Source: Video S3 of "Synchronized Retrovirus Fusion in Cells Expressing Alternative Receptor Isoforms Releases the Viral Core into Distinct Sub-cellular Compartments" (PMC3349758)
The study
The authors let fluorescent pseudoviruses carrying the avian sarcoma and leukosis virus (ASLV) subgroup A Env be taken up by CV-1 (African green monkey kidney) cells expressing one of two forms of the virus receptor, transmembrane TVA950 or GPI-anchored TVA800. NH4Cl keeps endosomes neutral and blocks the acid-dependent fusion; washing it out acidifies them. Single particles are then tracked.

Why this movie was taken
It follows a particle in a TVA950 cell through this block and release. Green is Gag-GFP, the viral content/core marker, whose fluorescence is reduced by acid; red is DiD, a viral membrane dye insensitive to pH; overlap looks yellow or orange. Virus was taken up for 40 min at 37°C in 70 mM NH4Cl. Cells were perfused with NH4Cl, then plain HBSS for 2 min, then NH4Cl again; the upper-left label appears to name the solution. A white circle marks the particle; thick lines are trajectories. The upper-right inset appears to show the whole field. Image pairs every 1.5 s (methods); no clock is visible in the frames supplied. Scale bar 1 µm.

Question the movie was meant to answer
How do the content and membrane signals of a virus particle behave, in brightness and position, when the solution is changed?

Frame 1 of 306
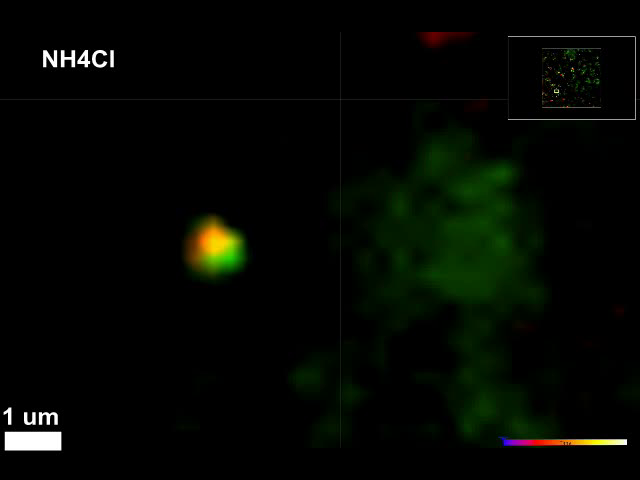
The system is a retroviral pseudotype inside a living cell, held one step short of fusion. The particle has a Gag core, marked by Gag-GFP and reported as HIV-1-derived for this arrest protocol (PMC4065388), inside a lipid envelope carrying ASLV Env and labelled here with DiD. From other work, binding to TVA at neutral pH primes Env to insert into the target membrane, and endosomal acid then drives the refolding that merges viral and endosomal membranes and opens a pore to the cytosol. NH4Cl prevents that step: NH3 crosses into endosomes and takes up protons, keeping the lumen near neutral.

Removing it will test how the particle responds as its compartment acidifies. If protons reach the core, Gag-GFP should dim while DiD persists; a fusion pore could then let Gag-GFP recover, because in related work the cytosol takes an acid load at washout but recovers from it within about 2 min, while endosomes keep acidifying (PMC3739801).

Now, under NH4Cl, the particle has both strong Gag-GFP and strong DiD in one compact spot, so its content is unquenched and still with its membrane label. The two signals are slightly offset, perhaps because the carrier moved between paired exposures or holds more than one virion; one frame cannot show that they have separated. The dim, diffuse signal beside it has little DiD and is probably cell autofluorescence or out-of-focus Gag-GFP.

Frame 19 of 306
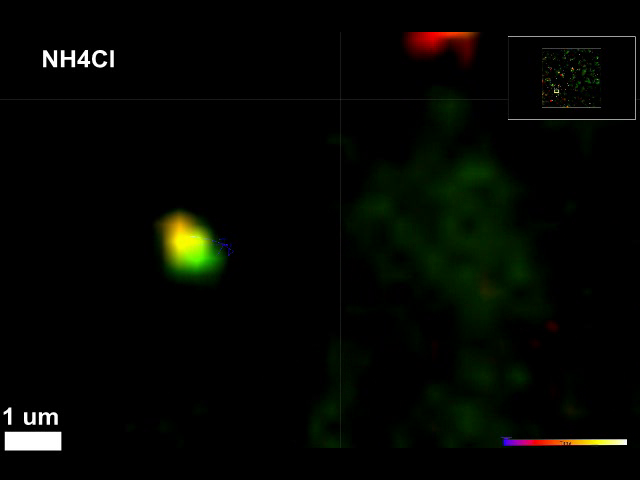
Still under NH4Cl, the virus-carrying compartment shows no sign of acidifying: Gag-GFP stays bright and DiD stays with it, as expected if NH4Cl keeps the lumen near neutral and fusion blocked. The particle first jitters within a few tenths of a micrometre, then shifts roughly half a micrometre away from the diffuse patch, carrying both labels together. Such confined motion followed by a short displacement would fit an endosome held by the crowded cytoplasm or cytoskeleton and then briefly moved by a motor, though one step cannot prove motor transport.

The offset between labels fluctuates, nearly vanishing once, but DiD mostly lies on the same side even while the particle barely moves. Motion between exposures is therefore unlikely to be the whole explanation; several unequally labelled virions in one endosome, or slight channel misregistration, are plausible. The neighbouring diffuse signal fades while the particle's Gag-GFP does not, perhaps through bleaching or a focus change.

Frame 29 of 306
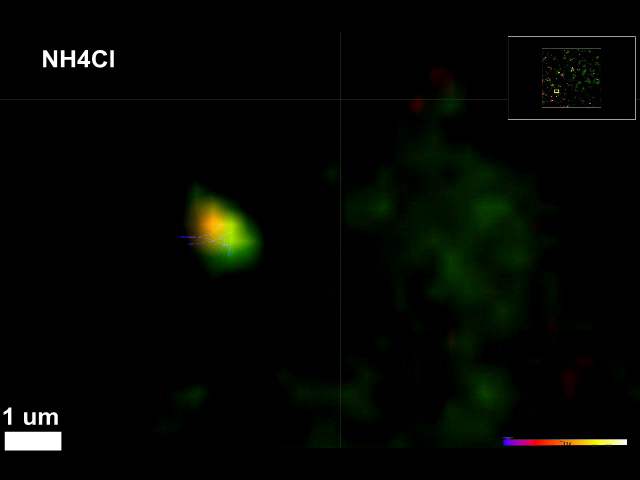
The endosome carrying the virus reverses direction: after drifting slightly farther out it returns about 0.8 µm toward the diffuse patch in a few successive steps, retracing its outward path and carrying both labels with it. Backtracking along nearly one line would fit a carrier switching between opposing motors, probably on a microtubule, although recoil of a tethered endosome could look similar.

As the carrier turns back, DiD flips from the far side of Gag-GFP to the side facing the patch. The labels then nearly coincide, and DiD ends on the far side again. A fixed channel misregistration, suggested earlier, cannot produce this flip; motion between the paired exposures, or virions rearranging within one endosome, fits better. Because the labels rejoin, this is not core release.

Gag-GFP looks somewhat dimmer after the return, but DiD has also fluctuated and NH4Cl is still present, so a focus change or bleaching is likelier than acidification.

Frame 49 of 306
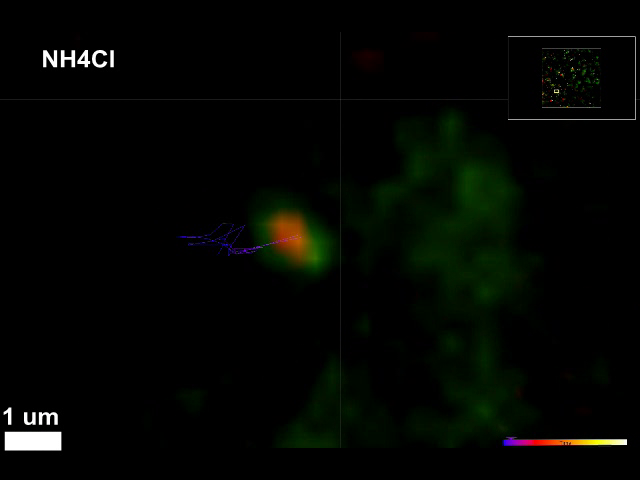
The virus is still neutral and its endosome is becoming more mobile. It first wanders over about 0.6 µm in steps of up to half a micrometre, then between frames 46 and 49 moves about 1 µm toward the diffuse patch in a single image step, carrying both labels. A displacement that long favours motor transport, probably along a microtubule, over local jitter, but one step cannot show the path taken or exclude recoil of a tether.

Gag-GFP fluctuates widely under continuous NH4Cl. Around frame 34 both Gag-GFP and DiD fall to roughly half and then recover by frames 42 to 44, as a particle slipping out of focus and back would do. Gag-GFP is weak again after the long step at frame 49, while DiD remains prominent and the diffuse signal nearby is unchanged. A fall in Gag-GFP relative to DiD is what acid reaching the core would produce, but after the earlier parallel dip, focus or position is likelier; whether the dimming lasts will help decide.

DiD still overlaps Gag-GFP, giving no sign of core release.

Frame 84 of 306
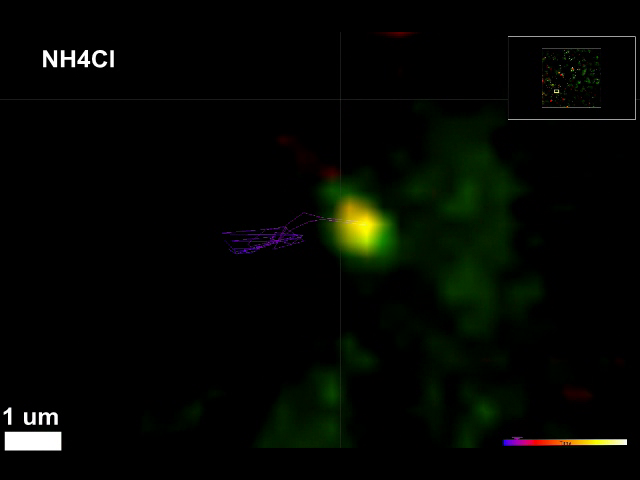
The virus's compartment is still neutral. Gag-GFP stays low through about frame 54, recovers by frames 61 to 67, dips again at frame 69, and ends as bright as at the start and almost fully overlapped with DiD. Such repeated dips with full recovery are fluctuation, probably from focus or the particle's position; they show neither acid reaching the core nor lasting bleaching. Because NH4Cl is still labelled as present, the recovery should not be read as a fusion pore reconnecting the core to the cytosol.

The carrier shuttles repeatedly over about 1.5 µm along nearly parallel paths, at times covering more than 1 µm between successive images, then after frame 78 breaks out of that range and runs more than 1 µm closer to the diffuse patch. This pattern fits an endosome switching between opposing motors on a microtubule, though no microtubule is labelled.

DiD again switches sides of Gag-GFP before the two realign, so the core and membrane labels are still travelling together.

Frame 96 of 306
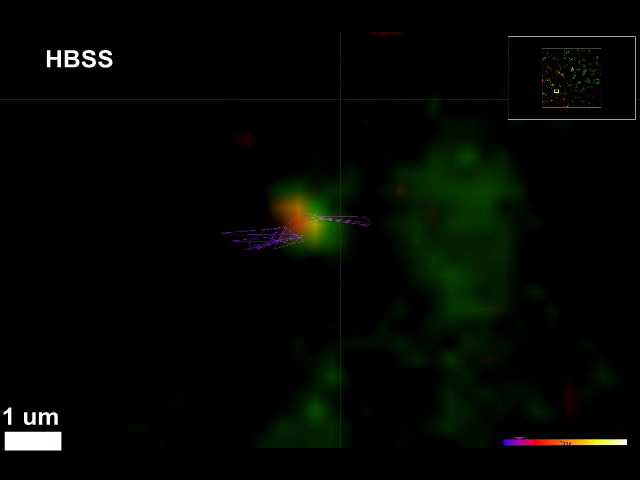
The block is now being lifted: the label changes to HBSS at frame 92, and Gag-GFP is falling relative to DiD. As NH4Cl washes out, NH3 leaves the endosome and strands protons inside; in related work this first pH drop hardly depends on the proton-pumping ATPase (PMC3739801). Some protons must then cross the viral envelope to quench the core.

Gag-GFP falls steeply from frame 86, while DiD stays prominent and dominates the spot by frame 94. The decline starts about three images before the label changes, and the diffuse cell signal brightens by roughly 40% at the same moment. In a companion recording of a virus that does not fuse, the cell signal also brightens as its core begins to dim at the switch. The solution therefore probably reached this cell slightly ahead of the label. Still, Gag-GFP has dipped and recovered before, so sustained dimming is needed to confirm acidification.

The carrier lingers near the patch, then retreats about 0.8 µm along its incoming path. Both labels return together, partly offset as before, with no sign of core release.

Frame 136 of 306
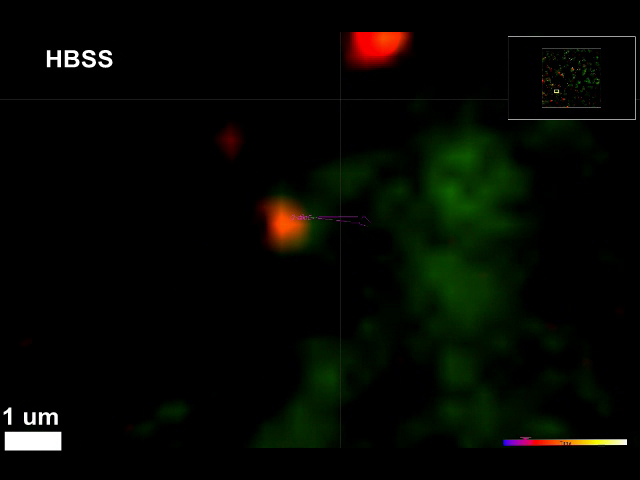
The virus's compartment is now very probably acidifying, and protons seem to be reaching the core. After a partial rebound around frame 103, Gag-GFP falls from frame 109 onward and stays low, leaving only a weak fringe on the patch-facing side that has almost gone by frame 136. DiD remains strong and compact, and the diffuse cell signal becomes brighter over the same interval, which argues against both focus loss and general bleaching. The dimming noted at frame 96 now looks less like a passing fluctuation.

The slow decline, lasting tens of seconds at the stated frame rate, resembles that of the non-fusing virus in the companion recording. It fits reports that endosomal and intraviral pH fall continuously after NH4Cl removal (PMC3739801). Core escape could also remove Gag-GFP, but no separate Gag-GFP spot leaves. If NH4Cl restores the signal, the core is still there and was merely quenched.

The carrier stops shuttling and jitters within a few tenths of a micrometre, perhaps because its motors disengaged or it became tethered; one particle cannot link this pause to acidification.

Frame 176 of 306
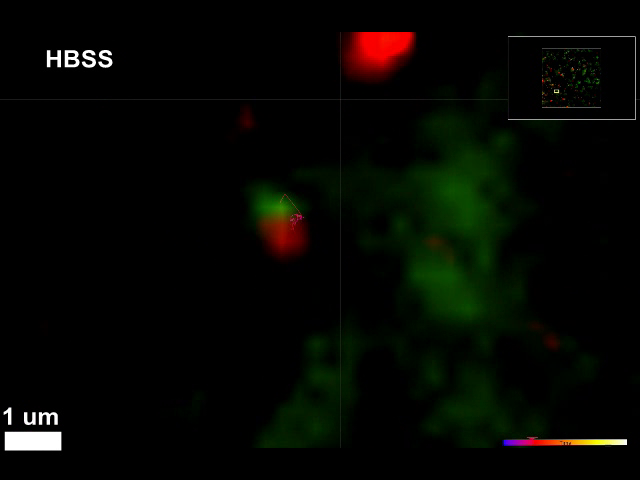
The viral core may now be parting from the membrane marker, the first candidate for core release in this movie. Until frame 169 the particle jitters in place with Gag-GFP still overlapping DiD but fading further, so the core is probably still there and quenched by acid. Then at frame 174 Gag-GFP appears as its own spot about 0.6 µm from the DiD centre, brighter than just before, and the DiD spot has lost nearly all its Gag-GFP. At frame 176 it sits closer, touching the DiD edge. The direction is across the line of the earlier shuttling.

In acid, a core can regain fluorescence if a fusion pore lets it equilibrate with the less acidic cytosol; pore enlargement would then free it from the DiD-labelled endosome. That fits low-pH-driven Env fusion. Early return of NH4Cl is unlikely, because HBSS is in mid-course and a quenched core would brighten in place. Motion between exposures, or two unequally labelled virions separating, could look similar. Earlier offsets rejoined, so lasting separation is the test.

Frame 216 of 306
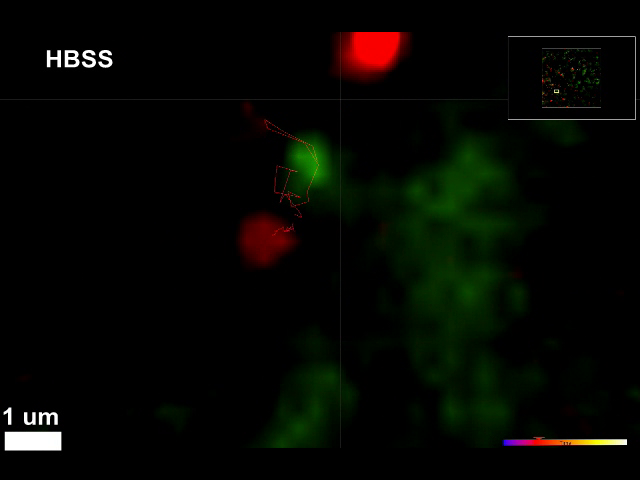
The viral core now very probably moves apart from the membrane that carried it, so Env-driven fusion has likely opened a way into the cytosol. Gag-GFP brightens and stands about 1 µm clear of DiD by frame 183, returns to its edge by frames 189 to 196 and briefly overlaps it, then ranges up to about 2 µm away and is still well separated at frame 216. DiD hardly moves, as expected if the viral lipids stay with the endosome. The sustained separation makes an exposure offset an unlikely cause.

Gag-GFP regains only part of its starting brightness under HBSS. That is compatible with a core in a cytosol still recovering from its own acid load, which other work places within about 2 min of washout (PMC3739801). It fades almost to background around frames 192 and 197 to 199, probably through focus or motion, so its identity across that gap rests on position. A virion lacking DiD, sorted into another endosome, remains possible.

The core's longer, reversing steps suggest it escaped the endosome's constraint, though diffusion and transport cannot be distinguished. Its DiD overlap at frame 209 is a passing encounter with a small DiD spot already there.

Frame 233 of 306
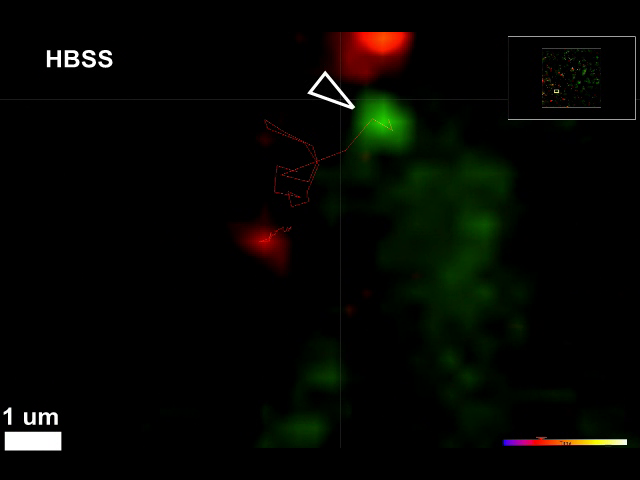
The separation holds and widens, which strengthens the case that fusion has freed the viral core from the endosome that keeps its membrane lipids. Gag-GFP first drifts back to about 1 µm from DiD at frame 219, dimmer and smeared by frame 222, but does not rejoin it. It then leaps about 1.3 µm in one image step and moves on in shorter steps, reaching nearly 3 µm away by frame 227, and stays there. The DiD-labelled endosome barely moves.

Gag-GFP then roughly doubles in brightness, still under HBSS and while the diffuse cell signal is beginning to fade. A core sealed in an acidifying compartment should not brighten. A core sharing the cytosol could, because other work reports that cytosolic pH recovers within about 2 min through Na+/H+ exchange and that a fused core's signal follows it (PMC3739801). Better focus could contribute.

The outward burst followed by near-arrest could be transport, or diffusion ending in a local obstacle; the track is too short to tell. The core now lies beside another, larger DiD-positive structure without clearly merging with it. The arrowhead marks this spot, but a virion poor in DiD in a near-neutral carrier is still not excluded.

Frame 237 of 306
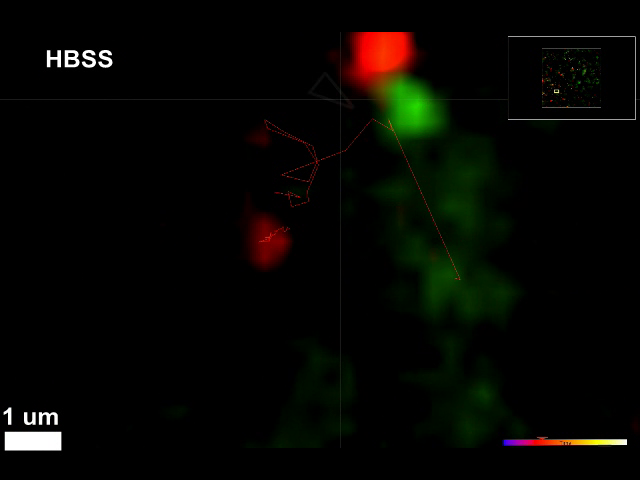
The bright Gag-GFP spot stays intact and unquenched under HBSS while its separation from the original DiD-labelled endosome grows to roughly 3.5 µm. This remains consistent with a core released into neutral cytosol. The spot holds nearly still, then steps about half a micrometre further away by frame 236, while the endosome only shifts slightly and keeps its DiD.

The roughly 3 µm jump drawn by the track at frame 234 is probably not core motion. The bright spot stays behind, and the track now ends in the dim diffuse patch with no comparable spot there, so tracking has probably switched to background. A fainter core leaving an unrelated particle cannot be excluded, which makes the spot's identity less certain than my last note implied.

Gag-GFP now abuts the larger DiD-positive structure, with slight overlap at their border. That structure has shifted too, and contact alone does not show binding or re-entry; a virion poor in DiD remains possible.

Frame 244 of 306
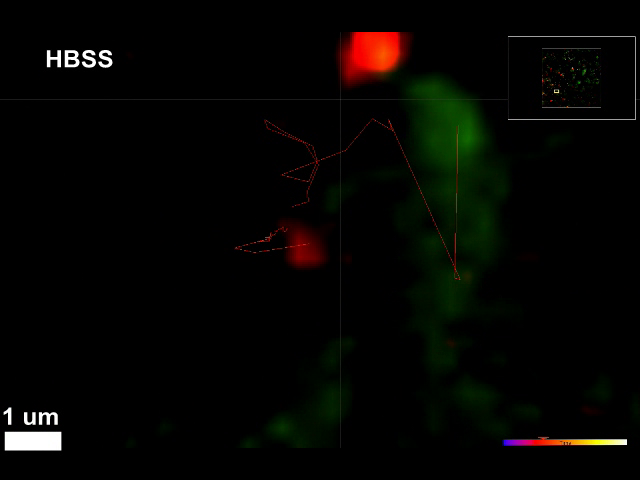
The Gag-GFP spot loses its compact, bright form while the endosome keeping the DiD becomes more mobile, so the two still behave independently. Gag-GFP drops abruptly at frame 239, remains dim beside the larger DiD-positive structure through frame 243, then appears at frame 244 as a broad, elongated signal clear of that structure's border. A dimmer, wider spot suggests a core leaving the focal plane and overlapping the diffuse patch; smearing during motion is also possible. Core disassembly or renewed acid exposure could lower the signal too, but this interval cannot show either. The brief contact gives no sign of lasting binding or re-entry.

The original endosome moves about 0.7 µm away from the patch, then reverses by about 1.3 µm toward it over two steps, still without visible Gag-GFP. Its earlier arrest was therefore not permanent, and motor-driven shuttling has probably resumed. The Gag-GFP track jumps back from the patch to the broad signal, supporting my suspicion of a tracking switch.

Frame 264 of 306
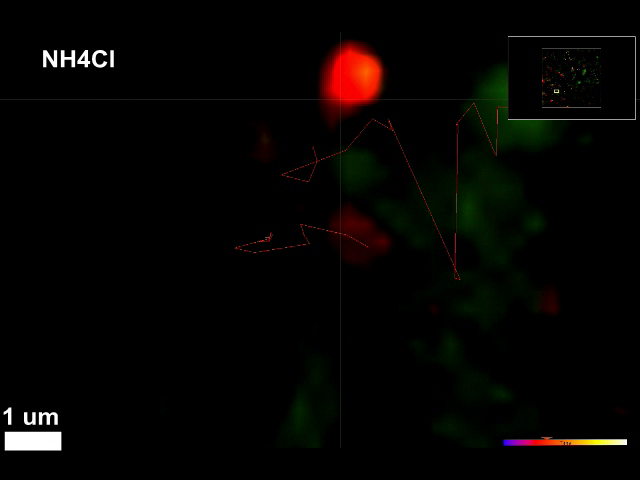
The cell is now being returned to neutral-endosome conditions: the label changes to NH4Cl at frame 252, and NH3 should again take up protons inside endosomes. The endosome keeping the DiD regains no Gag-GFP. At frames 254 to 257 its DiD is still nearly as strong as it was under HBSS, so the view there is fair, and the companion non-fusing virus recovers abruptly at its NH4Cl label. The absence here favours core loss over quenching, although perfusion could lag and DiD dims later in the interval.

The Gag-GFP spot re-forms brightly and compactly at frame 247, as bright as at any time since separation and still under HBSS, which argues against core disassembly as the cause of its earlier dimming. It then broadens and becomes hard to distinguish from the diffuse patch through frame 261. Fading that continues as NH4Cl returns points to focus or motion rather than acid. A signal at the inset's edge at frame 264 may be the same core, but its identity is uncertain.

The DiD endosome moves about 1 µm toward the patch, most of it in one step, consistent with renewed transport, and becomes dimmer and briefly elongated, perhaps through deformation or defocus.

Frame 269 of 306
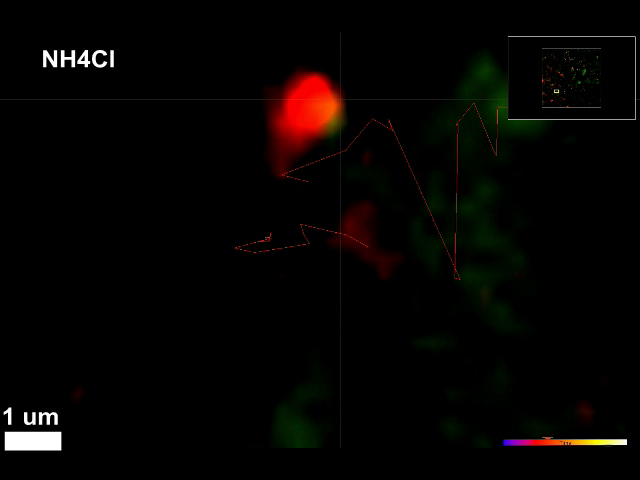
The endosome holding the original DiD still regains no visible Gag-GFP under NH4Cl, so this virus's core is more likely gone than merely quenched. These particular images add little to the test, because the endosome's DiD has fallen to less than half its earlier strength, it changes shape and may be partly out of focus, and repeated images leave only three distinct time points, probably a few seconds.

The separate, larger DiD-positive structure moves nearly 1 µm away from the diffuse patch. It already showed weak Gag-GFP overlap, and at frame 269 a Gag-GFP fringe appears on its trailing, patch-facing edge. That could be viral content brightening in a neutralizing endosome, which would make it a useful neighbour for comparison. Motion between paired exposures could also uncover such a fringe, so one image cannot show recovery.

The freed core is not identifiable. The candidate at the inset's edge fades by frame 266 and returns only as a weak, broad signal at frame 269, which could be the core partly hidden and out of focus or the diffuse patch shifting in focus.

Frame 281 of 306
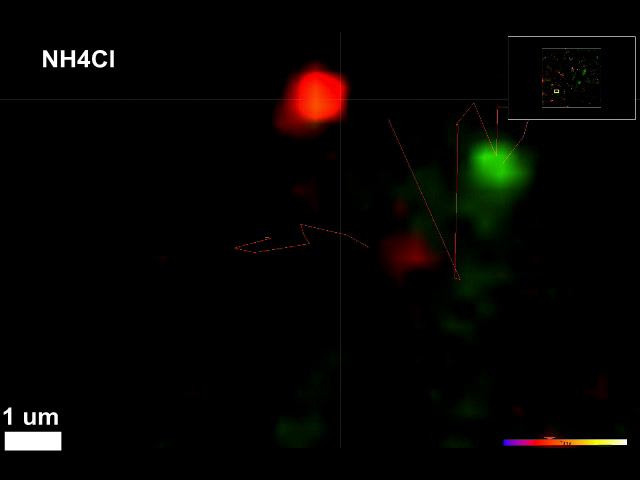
The Gag-GFP spot, probably the released core, is compact and bright again. It was visible at the inset's edge at frames 271 to 273, was lost through frame 277, then emerged by frame 279 and moved over half a micrometre back toward the diffuse patch, with the track ending on it. It is no brighter under NH4Cl than it had become under HBSS. This suggests it was already in a near-neutral place, as a core in the cytosol would be. In a companion TVA800 recording, by contrast, the parted Gag-GFP stays dim until NH4Cl returns and then brightens sharply. The core's identity across the gap is inferred.

The original endosome creeps nearly 1 µm toward the patch. At frames 274 to 277 its DiD is compact and about as strong as it was under HBSS, yet it shows no Gag-GFP. With NH4Cl present longer and the endosome evidently in focus, this clearly favours core loss over quenching.

The larger DiD-positive structure loses its Gag-GFP fringe by frame 271 and keeps only weak central overlap, so the fringe was not recovery from acid.

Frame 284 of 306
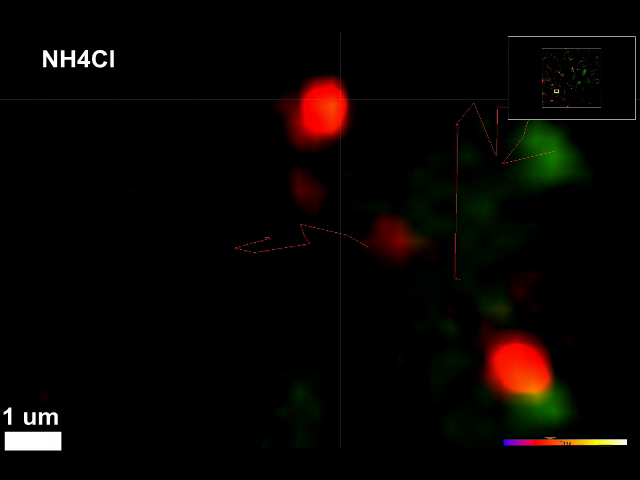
The probable released core keeps moving independently of its former endosome. Gag-GFP shifts about 1 µm while the original DiD endosome moves roughly 0.3 to 0.4 µm the other way, so they part further. Only one new time point appears here, at frame 284. Gag-GFP becomes dimmer and broader in that step, more likely through defocus or motion than acid, because NH4Cl is present.

The original endosome shows a trace of Gag-GFP at its patch-facing edge, no brighter than the nearby diffuse signal. That is too little to show recovery of a quenched core.

A second bright DiD structure appears abruptly beyond the original endosome, with Gag-GFP along one edge. It is probably another virus-carrying endosome arriving from another focal plane or from outside the view; a focus shift is plausible, since the patch changes texture as well. Its offset labels could reflect motion between exposures or unequally labelled virions, so they do not demonstrate another core release.

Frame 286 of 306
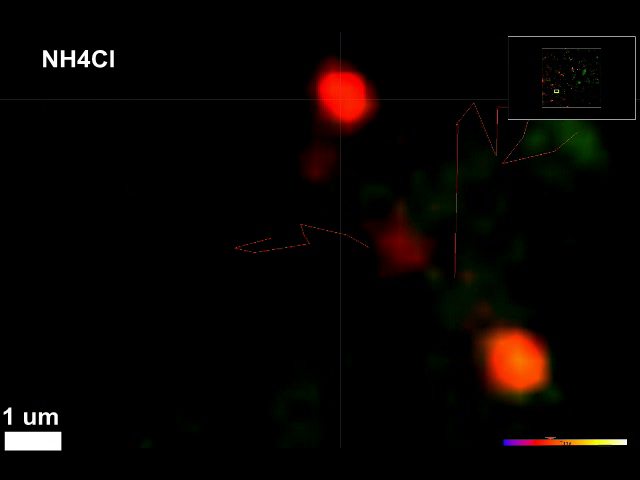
The newly arrived DiD endosome now has Gag-GFP and DiD together, which suggests it carries virus that has not released its core. Its Gag-GFP fringe collapses into the DiD spot in the single new time point of this interval, so the earlier offset was probably motion between exposures as it arrived, though virions rearranging within it are possible. This endosome is a useful comparison: under the same NH4Cl, a retained core can be bright alongside DiD, while the original endosome still shows no clear Gag-GFP. The trace at its edge does not persist as recovery, which favours core loss, although its dim, irregular DiD may mean it is partly out of focus.

The probable released core moves about another half micrometre away and fades further. The diffuse patch also weakens, so a focus shift is likelier than acid quenching. The larger DiD structure moves about half a micrometre the same way but loses its weak Gag-GFP overlap, probably another focus or exposure effect.

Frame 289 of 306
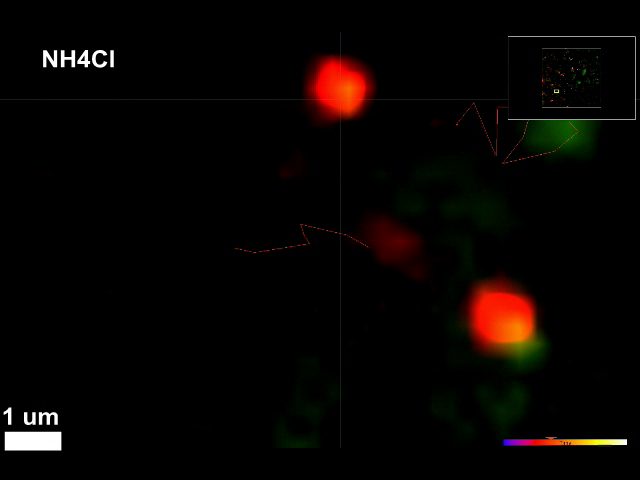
The retained-virus endosome and the original endosome continue to behave differently under NH4Cl, which keeps favouring core loss from the original. Only one new time point appears, at frame 289. The original endosome hardly moves, dims further in DiD and elongates, and even the trace of Gag-GFP at its edge is gone. Its faint DiD means that defocus still weakens this as a test for a quenched core.

The neighbouring endosome moves nearly 1 µm toward it, keeping bright Gag-GFP, but the label slips to its trailing edge. An offset that reappears with movement, after vanishing at frame 286, fits motion between paired exposures better than core release.

The larger DiD structure regains weak Gag-GFP overlap, so its loss at frame 286 was fluctuation. The probable released core also brightens slightly while shifting only a few tenths of a micrometre, with the track following it. That supports focus over acid or disassembly for its fading, although the inset hides part of it.

